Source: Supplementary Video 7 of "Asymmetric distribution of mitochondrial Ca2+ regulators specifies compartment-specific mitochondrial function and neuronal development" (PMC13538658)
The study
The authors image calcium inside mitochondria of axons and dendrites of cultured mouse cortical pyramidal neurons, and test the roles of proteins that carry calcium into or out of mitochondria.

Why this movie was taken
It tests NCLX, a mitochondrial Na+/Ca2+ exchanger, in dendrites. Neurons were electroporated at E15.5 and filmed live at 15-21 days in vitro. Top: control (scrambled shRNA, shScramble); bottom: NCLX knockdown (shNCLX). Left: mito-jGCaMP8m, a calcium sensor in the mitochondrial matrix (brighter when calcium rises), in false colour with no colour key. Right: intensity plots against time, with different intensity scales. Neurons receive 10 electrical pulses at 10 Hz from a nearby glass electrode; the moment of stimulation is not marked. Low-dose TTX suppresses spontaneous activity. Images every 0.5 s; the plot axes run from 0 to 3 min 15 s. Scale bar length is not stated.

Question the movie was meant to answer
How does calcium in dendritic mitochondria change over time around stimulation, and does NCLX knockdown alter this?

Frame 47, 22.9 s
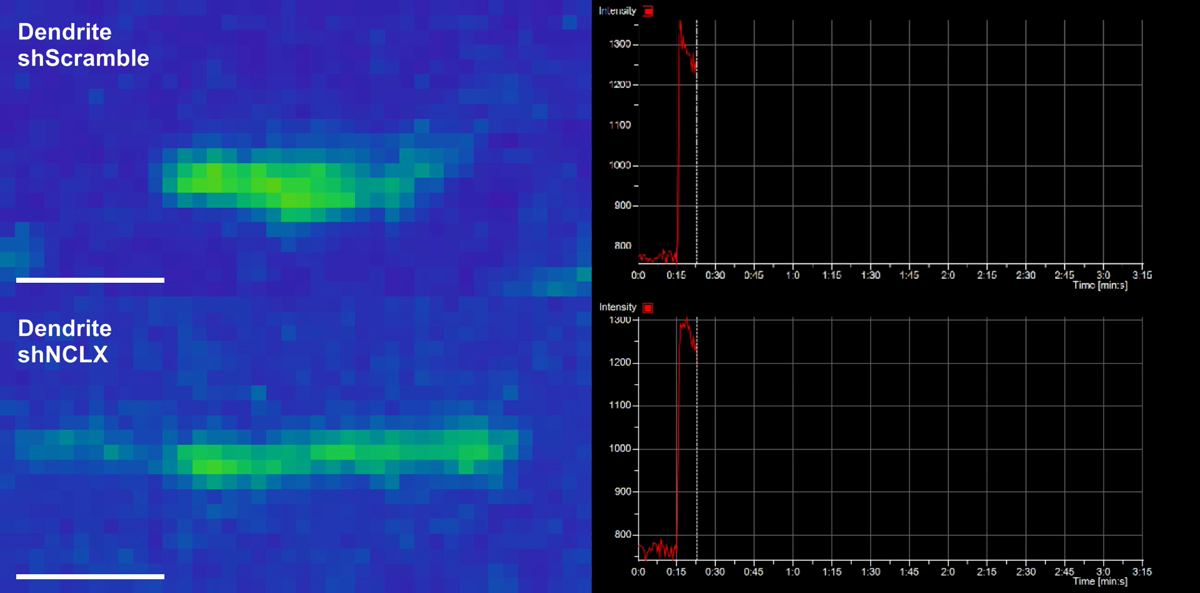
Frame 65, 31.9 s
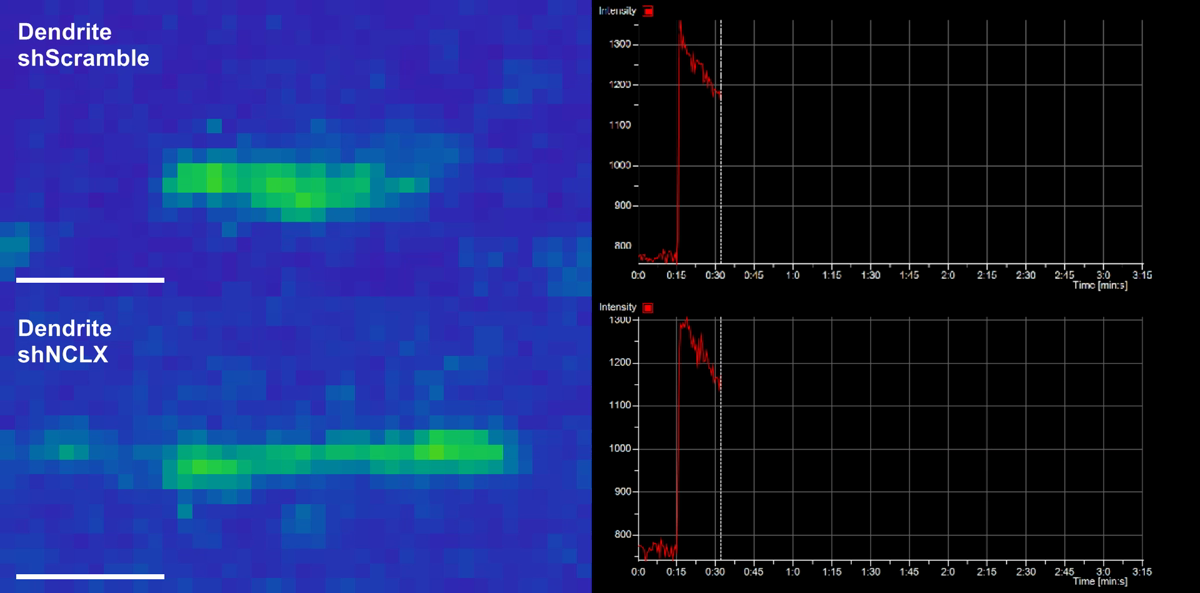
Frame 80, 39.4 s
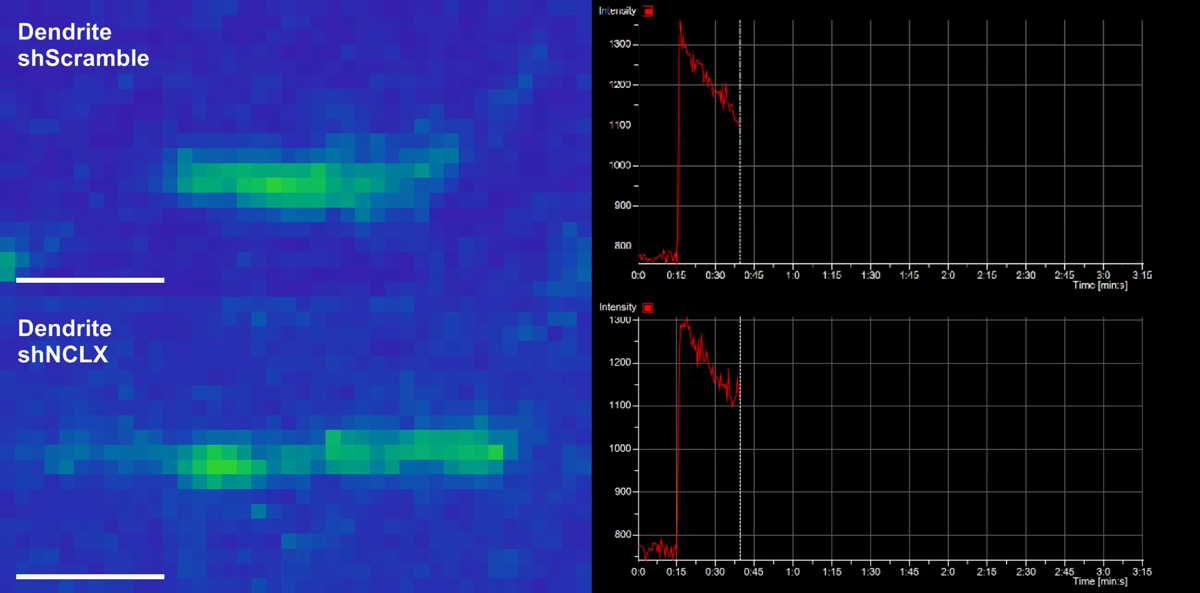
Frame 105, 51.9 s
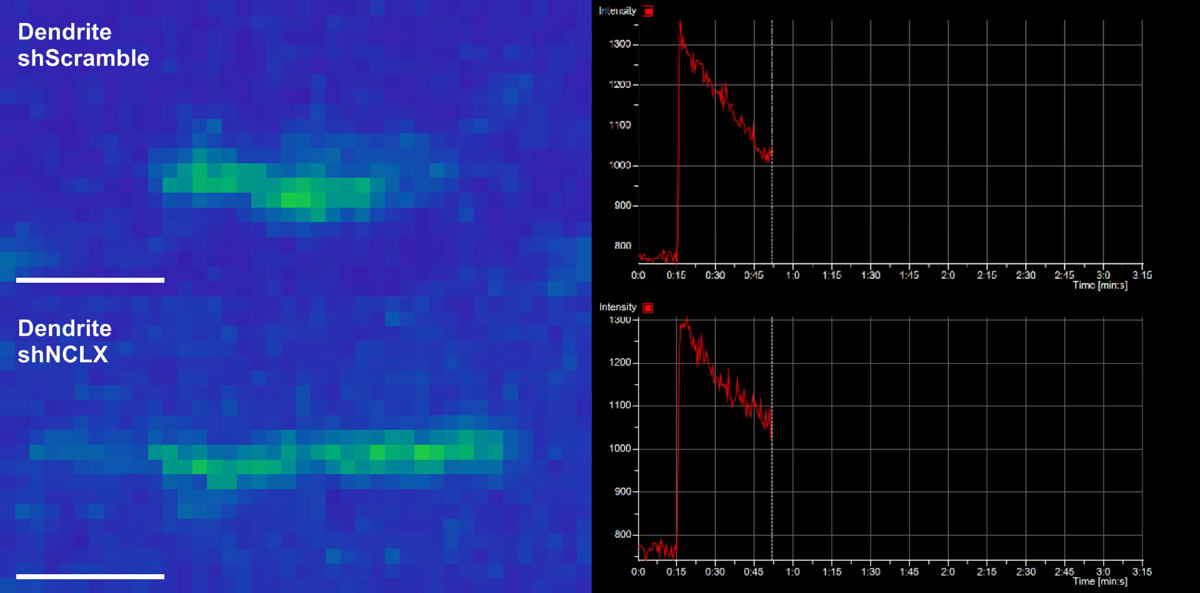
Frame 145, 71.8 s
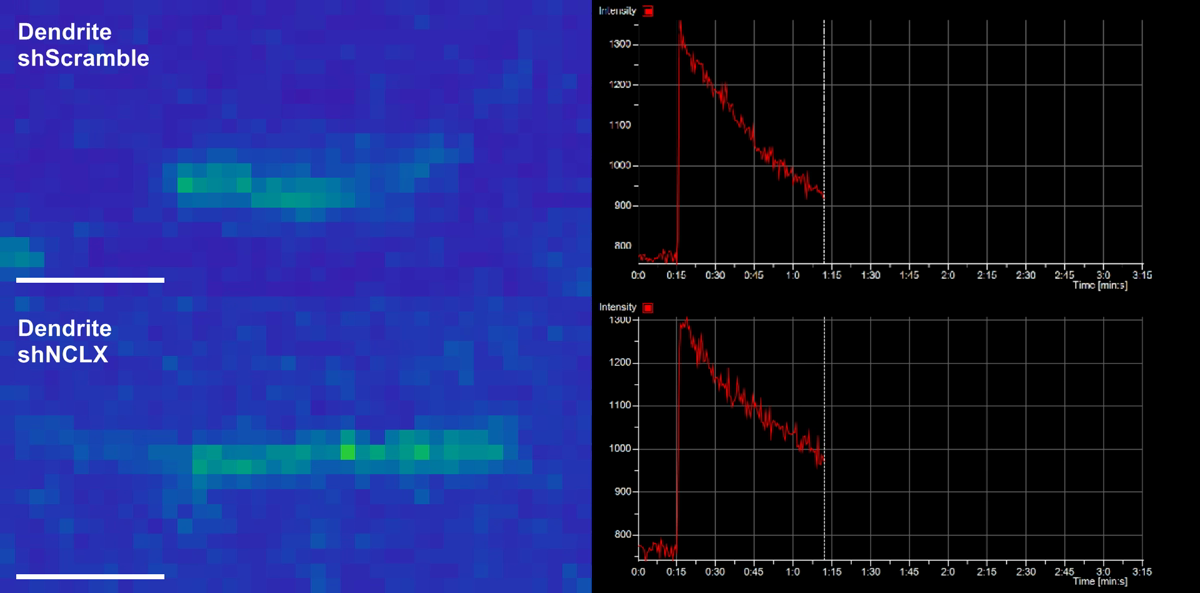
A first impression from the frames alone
Knockdown mitochondria clear at a nearly constant rate that is about half the control's and lasts about twice as long. Seen: control falls about 8.3, 8.7 and 7.2 units/s over 23-32, 32-39 and 39-52 s, then slows to about 4.8 and 2.9. The knockdown first falls about as fast as the control (about 8 units/s over 23-32 s), then holds about 4-5 units/s from 32 to 93 s before bending near 105 s. These rates come from approximate trace readings in the notes. Relative to each peak rise, the constant phases are about 1.4 and 0.85 %/s. Established: a carrier working near its maximum rate removes substrate at a constant rate, and fewer carriers lower that rate. Inference: the mid-decay lag and its later closure may be one effect, a lower ceiling on export acting for longer, and not a chance lag followed by catch-up. This matters because the movie is listed as showing no NCLX effect in dendrites; a single decay constant, or a late endpoint, could miss it. Sensor nonlinearity, matrix phosphate buffering and variation between two cells could give the same shapes.

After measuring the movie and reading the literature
One dendrite's steady calcium clearance, cause unproven
In the one NCLX-knockdown dendrite filmed, mitochondrial calcium falls in an almost straight line for about 45 seconds at roughly half the paired control's early speed, but it first fell as fast as that control and one untreated dendrite elsewhere decays about as slowly, so a lowered export limit is not shown.

What cannot be tested comes first: this movie holds one knockdown and one control dendritic mitochondrion, no second knockdown dendrite was filmed in the set, main Figure 5 could not be opened, and the sensor is uncalibrated. Whether NCLX causes the shape is therefore untested.

What is seen: the knockdown mitochondrion first sheds calcium quickly, at 18 and then 10 units/s, as fast as or faster than its control. From about 32 s it falls in a straight line at 4.4 units/s for about 46 s. The control falls in a line at 8.4 units/s for about 22 s from 19 s. Image pixels give the same knockdown shape in both halves of the mitochondrion. 'Half the rate, twice as long' is thus numerically right, but it joins phases at different loads. Compared at equal remaining signal, the two-fold gap exists only between 70 and 55%; above that rates are equal and at 55-25% within about 1.3-fold.

A lowered export ceiling should slow removal most when calcium is highest. This mitochondrion was fast then. The one untreated dendrite long enough to compare (Video 1) decays as slowly overall, with a time constant of 65 s against 62 s for the knockdown and 41 s for the shScramble control. A fast drop followed by a slow stage is visible, by eye, in three of three responding TTX-treated but otherwise untreated dendrite traces in Supplementary Figure 2b. The paper's groups, 27 and 32 dendrites, show no difference in decay constant, and its blot shows about one third less NCLX.

One test went the reader's way. Started at 80, 70 or 60% of the rise, the knockdown is significantly straighter than an exponential, while neither control dendrite is from 70 or 60%, and from 80% one is borderline and the other not. In the 70-55% band the Video 1 dendrite is also faster than the knockdown (1.25 against 0.83 %/s). So control dendrites overlap the knockdown in speed, not in straightness. The knockdown axon gives only a weak, start-dependent hint.

Sensor saturation can make a decay look straight (simulation) but not produce the early break. Slower NCLX-deficient efflux, and straight-line fits to it, are already published, as is uneven knockdown between neurons. 

Verdict: a real straight stretch in one mitochondrion. Variation between mitochondria is the likeliest cause (inference, about 65%); a lowered ceiling is possible (about 15%). Plotting rate against load for the recorded dendrites would decide.

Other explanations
(a) Lower export ceiling from NCLX loss: about 15%. For: straight phase in the knockdown and not in two control dendrites at the same load; established: fewer carriers lower the maximum rate. Against: first fast fall above the ceiling, rates equal to control above 70% and within about 1.3-fold at 55-25%, unchanged group tau. 
(b) Sensor saturation straightening a decay: a likely contributor, not exclusive. For: simulated exponentials through a Hill n=2 sensor give near-constant slopes for 60-90 s. Against: saturation gives a slow start, not the knockdown's fast-then-slow break; the same sensor gave a plain exponential in Video 1's dendrite. 
(c) Matrix phosphate buffering or continued uptake: about 15%; no test possible from these movies. 
(d) Focus, drift, bleaching or display artefact: about 5%. Against: image ROI reproduces the trace in both halves, no broadening of the knockdown mitochondrion. For: slow steps (flat at 105-122 s, then a drop), and the bright centre shifts about 6 units (of 4 px) along the mitochondrion late in the decay.

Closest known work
Nearest: PMC8172942 (opened, passages): NCLX-knockout hippocampal axonal mitochondria and NCLX-deficient SH-SY5Y cells export calcium more slowly; in SH-SY5Y cells efflux is taken as a straight line over 150 s. Same: slower efflux, straight-line description. Differs: axons and a cell line, no test of straight against exponential. 
PMC8808183 (opened, passages): shNCLX slows mitochondrial recovery in hippocampal neurons, after brief NMDA only in a subset of cells, put down to uneven knockdown. Differs: NMDA or burst load, no rate-shape analysis. 
PMC13538658 (source, opened): no change in dendritic tau. 
Left as new: only a tested straight mid-decay stage in one knockdown dendrite, cause unknown. 
Search results not opened: PMC7526510, PMC12149423, PMC9777275, PMC12894878, PMC13483046. Older sympathetic-neuron release kinetics were searched for and not found there.

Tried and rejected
Exponential, bi-exponential, Michaelis-Menten and straight-then-exponential fits. Saturable model beats exponential in both Video 7 traces from 19 s (AIC 750 vs 789 control, 854 vs 897 knockdown); from 32 s only in the knockdown (757 vs 828); its control half-saturation (866) exceeds the signal range. The saturable fit in the knockdown counts for the reader, but it was not refitted with a calibrated sensor. First-crossing band slopes were replaced by mid-crossing times because truncation biases them. Two-mitochondria mixture rejected: both halves agree. My first statement that Video 1's rates lie 'beside or below' the knockdown's in every band was wrong for 70-55% and is corrected.

